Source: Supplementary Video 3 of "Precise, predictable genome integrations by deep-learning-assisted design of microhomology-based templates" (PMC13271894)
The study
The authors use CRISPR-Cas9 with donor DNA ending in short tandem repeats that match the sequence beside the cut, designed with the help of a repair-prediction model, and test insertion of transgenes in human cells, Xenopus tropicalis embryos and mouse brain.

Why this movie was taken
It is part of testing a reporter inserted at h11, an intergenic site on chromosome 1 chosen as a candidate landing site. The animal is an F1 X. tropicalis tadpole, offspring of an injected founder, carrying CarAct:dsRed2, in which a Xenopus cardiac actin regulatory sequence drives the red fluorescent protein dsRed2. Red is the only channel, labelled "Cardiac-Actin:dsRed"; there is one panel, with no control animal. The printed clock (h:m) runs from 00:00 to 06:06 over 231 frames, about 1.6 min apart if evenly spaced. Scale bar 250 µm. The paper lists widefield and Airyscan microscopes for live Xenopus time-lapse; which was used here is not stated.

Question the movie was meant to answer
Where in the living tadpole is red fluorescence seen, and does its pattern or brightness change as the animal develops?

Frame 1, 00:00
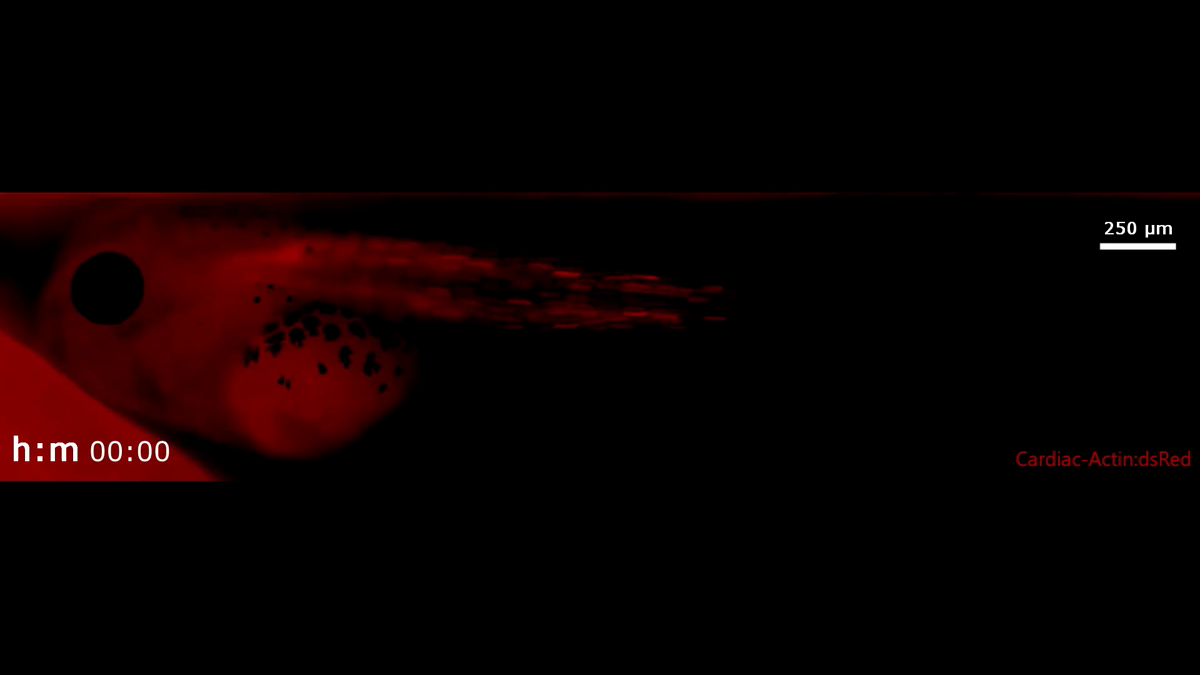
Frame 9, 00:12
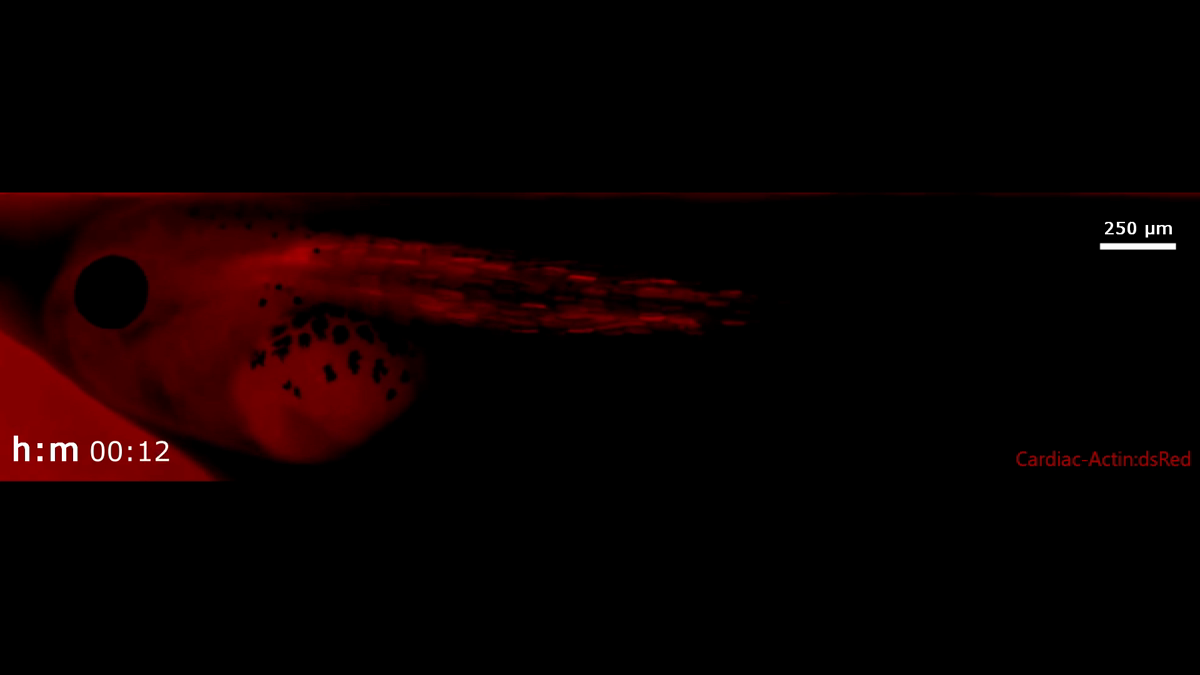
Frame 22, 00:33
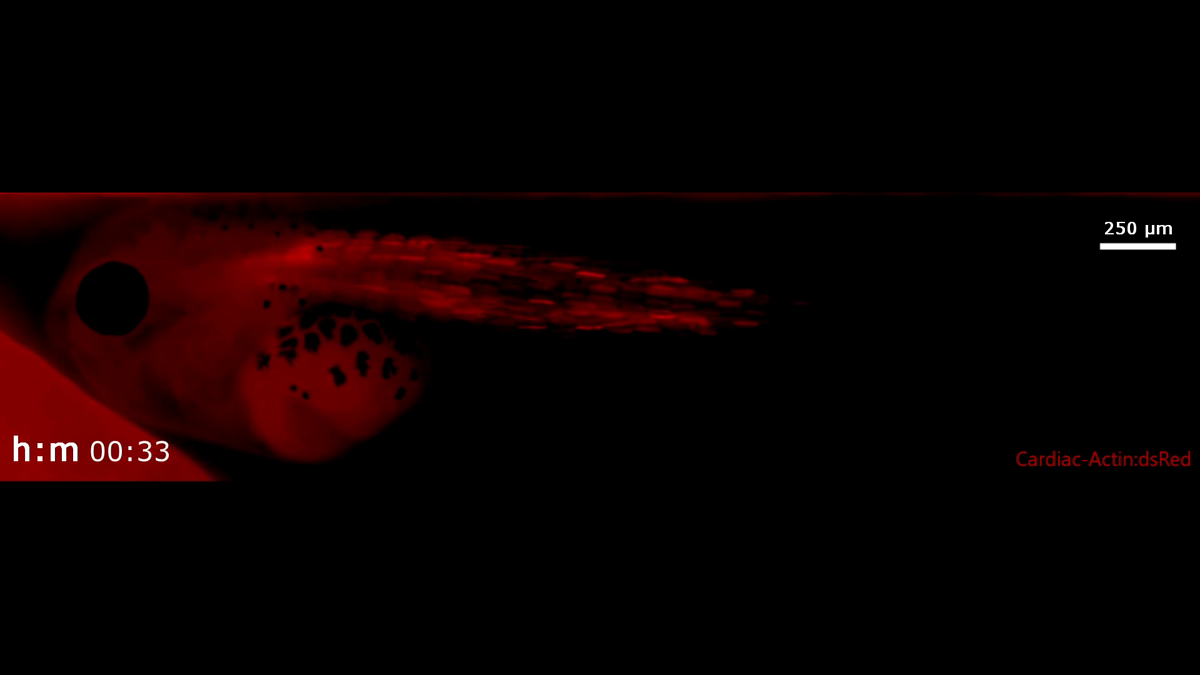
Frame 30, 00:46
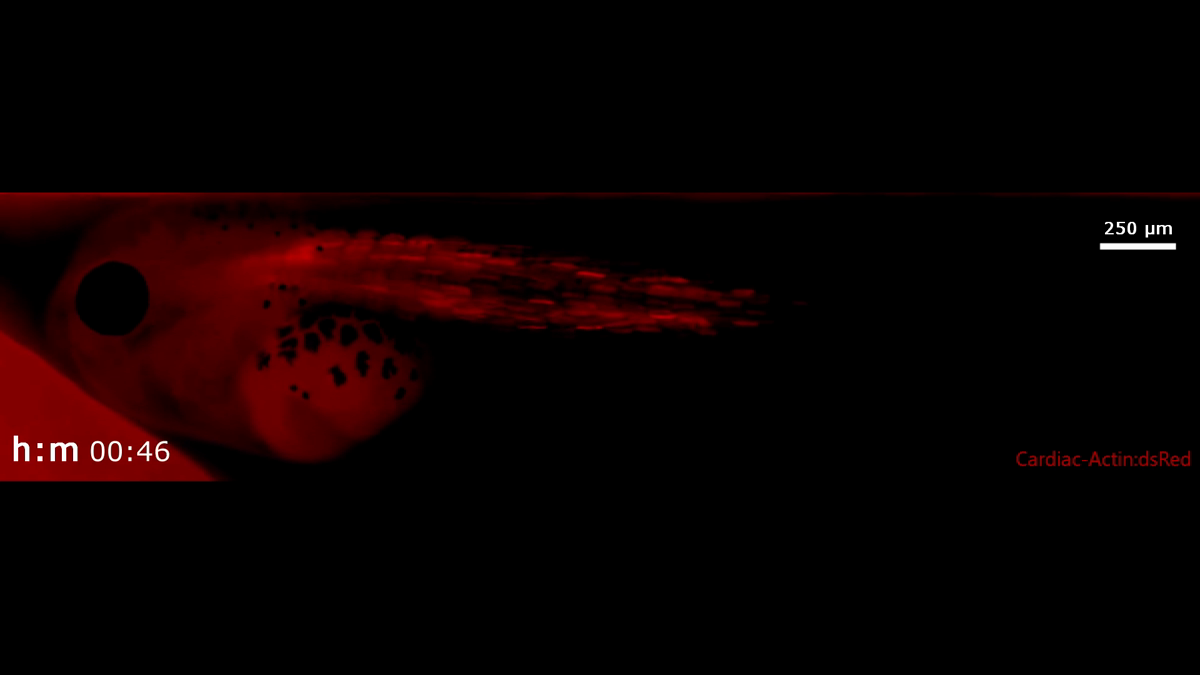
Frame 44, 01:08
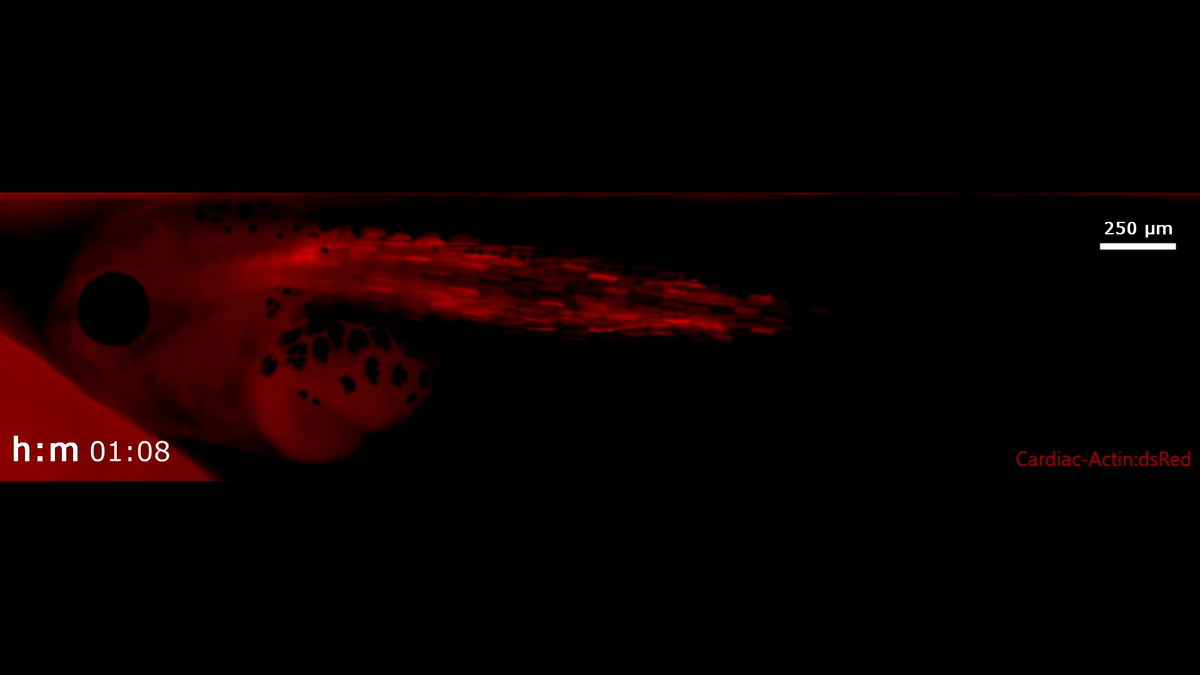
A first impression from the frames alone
The tadpole's developmental progress looks too large for a six-hour clock. In the movie, two followed tail fibres separate by about a third (514 to 692 µm), the yolky belly folds and becomes pigmented, jaw and throat muscles go from undetected to strongly labelled, and tail fibres brighten two- to fourfold. In Xenopus this set of changes usually spans several stages and much of a day or more, and dsRed2 alone takes hours to mature. There are only 32 distinct pictures, so a true spacing of tens of minutes to an hour would fit the biology better than the printed 11 minutes or so. This is inference: the alternative is unusually fast growth in a warm animal, exaggerated by roll and straightening. If the clock is compressed, every rate in the notes is too high.

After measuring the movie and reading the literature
Tadpole ages too much for its clock
In one movie stamped as six hours, a tadpole's muscle band stretches by over a quarter while its gut, eye and jaw muscles change by what looks like several stages; the printed time was laid over the rendered video and may be too short, but this could not be tested and a sister movie shows a tail growing almost as fast.

The claim needs three tests that could not be run: reading the raw timestamps, knowing the temperature, and staging siblings. The one available comparison partly goes against it. What follows is one animal in one movie.

The tadpole does age a great deal. It begins with a round, yolky belly and dim tail muscle. It ends with a folded gut under black peritoneum, a bright ventral dot, and strongly red jaw and throat muscle. Of 37 tail fibres seeded, 25 could be followed through all 32 distinct pictures. They separate by a median 29%, smoothly, and already by about 15% before the first pose jump. Eye to last fibre grows 22%; the eye widens 13-16%, though part of that rise coincides with a pose jump and the late fits are weaker. Tail brightness rises 3.6-fold while a static bright wedge barely drifts. The observation is sound; the reader's 35% lies high in the measured spread.

Is the clock wrong? It advances on each video frame sampled, even while one picture is held for six to nine frames. It was therefore laid over the rendered video. In Supplementary Video 2 repeated times go with repeated pictures. An overlay may still have the right total, so this raises the question without answering it.

Published timing leans towards a longer recording. The gut sequence seen resembles stages 41 to 44 or 45 (staging mine, from a side view). In X. tropicalis one paper puts stage 43 at three days and feeding tadpoles at five.

Video 2 leans the other way. There, one tadpole lengthens 18% from eye to tail tip in a printed 5 h 56 min, about 3.0% per hour against 3.7% here. Its eye widens only 4-7% and its belly changes little, but it appears younger and carries another reporter. Either both clocks are short, or fast tail growth is ordinary and only the organ changes look quick.

The paper gives no interval, temperature or stage for this movie in the passages and Fig. 3 that I examined, and draws no rate from it. Supplementary Fig. 11 was read as a legend only. Its claim, muscle-restricted expression, is unaffected.

Seen: large growth and an overlaid clock. Untested: that the clock is compressed, and by how much. I put compression at slightly better than even (about 55%). The practical lesson is narrow: do not quote hourly rates from this movie until its timestamps are read. This is a labelling caution rather than biology.

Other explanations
1. Clock right, warm fast animal (about 35%). FOR: Video 2 tail growth. AGAINST: Video 2 eye +4-7% and little gut change, though that animal looks younger and carries another reporter; published stage spacing.
2. Roll, straightening or refocus as main cause (about 5%). FOR: jumps at frames 109, 187, 222; eye rise overlaps the first jump. AGAINST: fibre stretch is smooth and 1.15 by 02:28, before it.
3. Missing pictures as main cause (about 5%). FOR: late long holds. AGAINST: growth steps are even through most of the series.
4. Clock in days:hours: excluded by rollover at 60.
5. dsRed2 maturation sets a minimum duration: not usable, since protein made earlier can mature on screen; not measured.

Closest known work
Nearest: PMC2786259 (opened): X. tropicalis stage 43 at 3 days, feeding tadpoles at 5 days. Same species and stages; no growth measurement, no such movie. PMC9445888 (opened): order of gut coiling NF 41-46; same sequence, X. laevis, no hours per stage in passages read. PMC11514049 (opened): X. tropicalis pre-feeding about 3-4 days at 23-25 C. PMC8028753, PMC6288844, PMC10953317 (opened): no usable stage-to-hour values in the passages read. Left as new: only the measured mismatch and the overlay behaviour of this clock, a caution about one file and no new biology.

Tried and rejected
Tail-tip position in the main movie: rejected, new distal fibres light up. Dark-blob eye segmentation and a first circle fit were unstable; replaced by a log-gradient fit with overlay. Video 2 landmark tracking kept only 4 points; its stretch of 1.11 rests on 3 pairs and is not relied on. Video 2 tail tip depends on threshold early on (975-1032 px at frame 84, with larger scatter at frames 90-104) because background falls; the quoted +18% uses the highest threshold and agrees with the visible outline. A rougher by-eye reading of an earlier, dimmer display gave only about 9% and was superseded. Video 2 early recording: tip reaches the cropped edge. Video 2's own clock has short final steps (05:53 to 05:56, held), so it too may be edited. No open X. tropicalis hour-by-stage table found.

